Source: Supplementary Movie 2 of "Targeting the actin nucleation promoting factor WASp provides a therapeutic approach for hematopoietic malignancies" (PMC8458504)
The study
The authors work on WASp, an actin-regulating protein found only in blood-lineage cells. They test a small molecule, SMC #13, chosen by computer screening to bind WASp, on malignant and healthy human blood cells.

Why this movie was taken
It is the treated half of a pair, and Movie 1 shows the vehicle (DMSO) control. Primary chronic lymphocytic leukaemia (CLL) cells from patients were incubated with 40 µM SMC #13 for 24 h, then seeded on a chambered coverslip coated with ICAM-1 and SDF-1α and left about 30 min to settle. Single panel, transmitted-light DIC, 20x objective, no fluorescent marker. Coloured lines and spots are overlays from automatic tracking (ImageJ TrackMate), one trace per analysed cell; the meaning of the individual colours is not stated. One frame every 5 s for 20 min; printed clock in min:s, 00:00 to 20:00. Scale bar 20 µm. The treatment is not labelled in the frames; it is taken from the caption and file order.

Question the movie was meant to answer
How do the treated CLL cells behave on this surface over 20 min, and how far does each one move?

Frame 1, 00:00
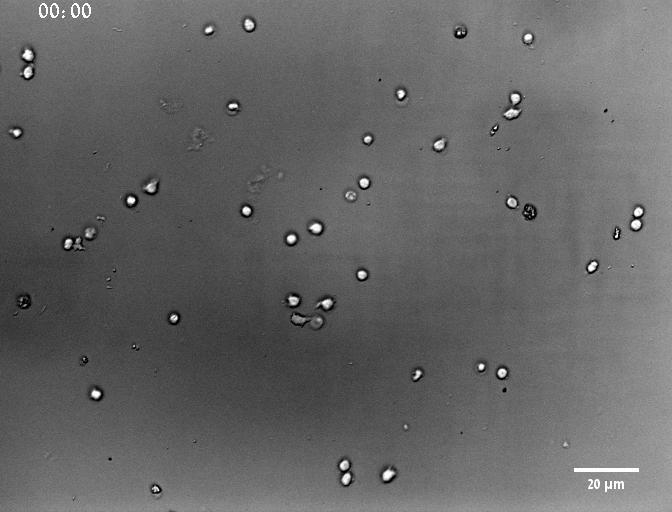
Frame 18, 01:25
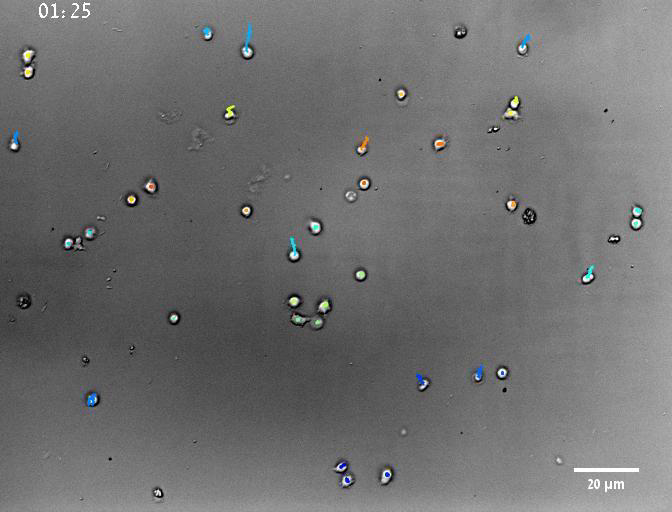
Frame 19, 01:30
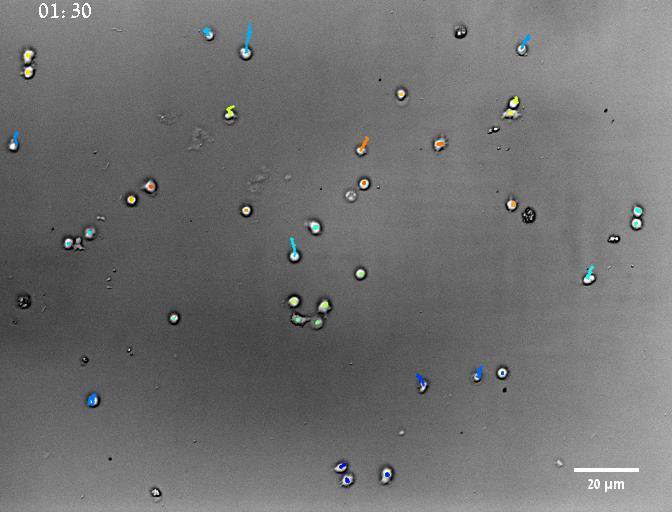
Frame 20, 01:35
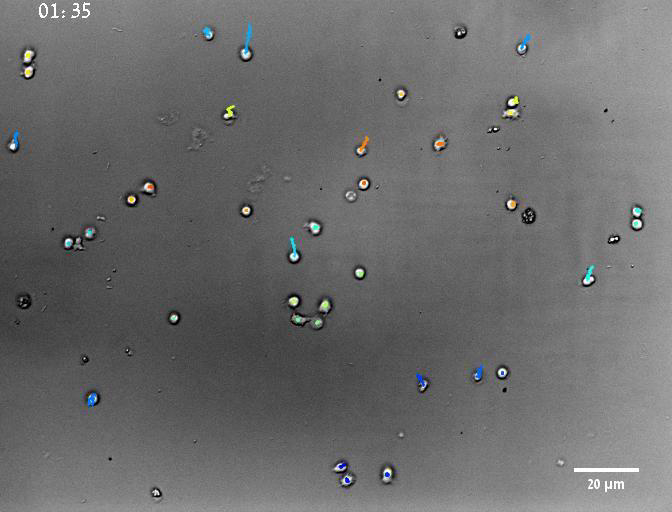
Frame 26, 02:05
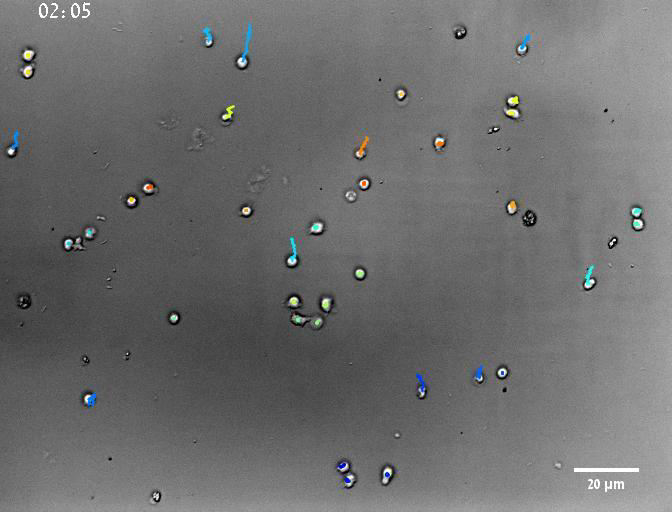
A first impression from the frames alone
The drug may tighten anchoring rather than slow crawling. Seen in the frames: displacement is close to two-state. Roughly two-thirds of tracked cells end within about one diameter of their start. Most travellers cover tens of micrometres in one shared direction, without stable fronts, alongside debris. According to the summary, the paired DMSO field has more movers, but they also share a direction with free particles. Inference: if transport causes most displacement in both movies, the treated field has fewer loosely held cells, so the shorter tracks would reflect firmer attachment rather than weaker actin-driven motility. Established knowledge: WASp loss usually impairs integrin-dependent adhesive structures, so firmer anchoring would not be the simple expectation. Death-related sticking or a compound effect on the surface are alternatives.

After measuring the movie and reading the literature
Drug-treated blood cells stay put; others drift
In one film per condition, moving cells mostly slid in one shared direction (in the leukaemia pair, the same as loose debris), and in the leukaemia and lymphoma pairs fewer drug-treated cells moved; why they stayed put was not tested.

Untested first: no film applies a known force or a viability dye, so how firmly cells are held is unknown, and the source reports that active LFA-1 falls 62.6% after drug in Jurkat cells, against LFA-1 anchoring. The observation stands; the interpretation is half supported.

In the treated CLL film 34 of 53 frame-1 objects stayed within a diameter over five minutes. The 25 long tracks head along -112 degrees and 15 loose particles along -114. Other objects stay fixed, so the stage is not drifting. The vehicle film has its own heading, +27 degrees (64 tracks), close to its nine moving particles, +29. Six of six films have a single heading; in NHL control the mean heading turned by over 40 degrees. Debris was checked only in the CLL pair. I infer slow convection carrying loosely attached cells.

Displacement then splits into fraction and speed. Moving objects went from 34/51 to 19/53 in CLL and 35/67 to 2/95 in NHL, against 25/40 to 22/39 in naive PBMC. This is one field per condition. Movers were about 30% slower in treated CLL, where debris was also about 20% slower; in treated NHL only two remained, too few to compare. Resting objects were released less often, with tracker error in those rates.

Several measurements go against the reading. Mover speeds are not correlated in time in CLL. Between 7 and 16% of mobile windows oppose the common heading. Anchored jitter is not consistently lower with drug. Control CLL cells ruffle as they travel while treated movers look smooth, by eye in a few cells, so lost actin activity may contribute. Slower debris in treated CLL means weaker local flow could leave more cells still. Sick cells and patchy coating remain open.

The paper reports the reduced displacement; its violins show treated medians near zero and its rose plots show parallel tracks. It calls this migration, with no drift correction in the migration Methods. Fig. 6d and the Fig. S3E image were not opened. The nearest other paper opened shows that failed LFA-1 release slows T cells. I found no reanalysis in six searches. What is new is the shared heading with debris and the split into fraction and speed, not a mechanism.

A deciding test: sealed chambers with tracer beads, then graded-flow detachment with a viability dye, with and without LFA-1 blockade, including WASp-null cells.

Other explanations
1) Lost active crawling, the paper's reading (0.25 as main cause). For: control CLL ruffle and some tracks turn or loop; absolute CLL mover speed is lower (p=0.013); WASp-KO Jurkat show reduced displacement. Against: heading shared with debris; sideways velocity spread of mobile objects not reduced (CLL 1.45 treated vs 1.37 control; NHL 1.08 vs 1.02).
2) Dying or sick cells sticking (0.2). For: 24 h at 40 uM; dark granular bodies in the treated CLL field. Against: PI assay TD50 171 uM, but measured in healthy PBMC. Untested here.
3) Field, coating, patient or local flow difference (0.25). For: one field per condition; headings differ between films; treated CLL debris is slower (3.3 vs 4.1); no debris speed was measured in NHL. Against: both malignant pairs agree, as do the paper's pooled plots.
4) Stage drift (<0.02): excluded by fixed objects.
5) Unintended SDF-1 gradient (0.05): does not explain debris.

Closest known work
Nearest: PMC8458504 (source, opened): same data, same still majority in its violins, read as lost migration. What is left as new: the shared heading with debris, and splitting displacement into fraction moving and speed when moving.
PMC2994845 (opened, passages): blocking calpain slows T cells on ICAM-1 because LFA-1 adhesions fail to release, so 'stuck' can look like 'slow'. Differs in agent and cell type; its cells stay polarised with elongated tails, not seen here.
PMC6527389 (opened, passages): T cells on ICAM-1 with SDF-1 crawl upstream at 100/s shear; blocking LFA-1 on endothelium gives downstream travel. Differs in imposed shear, cell type and P-selectin on the surface.
Abstracts only: PMC4741449, PMC6205546 (CXCL12 and integrin activation in CLL); PMC4294773 (losing WIP-WASp binding degrades WASp and disrupts podosomes, against firmer adhesion).
Searches 30-33, 36, 37 returned no paper on WASp loss with firmer lymphocyte anchoring and no reanalysis of this assay; they cover openly licensed titles and abstracts only.

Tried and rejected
First tracker run returned no output and was rewritten. Pairwise mover speed correlation: about zero in CLL (214 and 1144 pairs), weak in NHL control (0.09, 905 pairs), 11 pairs in NHL treated; counts against common pulsing. Frame-1 elongation: 0.19-0.26 above 1.4 in all four films, no discrimination (only 21 objects in main). Anchored jitter: no consistent effect. Stage drift rejected. Printed bar: 65 px for 20 um gives cells 4.0-5.4 um wide, small for lymphocytes, so distances may be underestimated; I rely on fractions, ratios and directions. Debris tracked only in the CLL pair. PBMC counts used a rescaled tracker on the first 15 min. Not run: debris in NHL or PBMC, drift-subtracted tracks, activated PBMC pair.

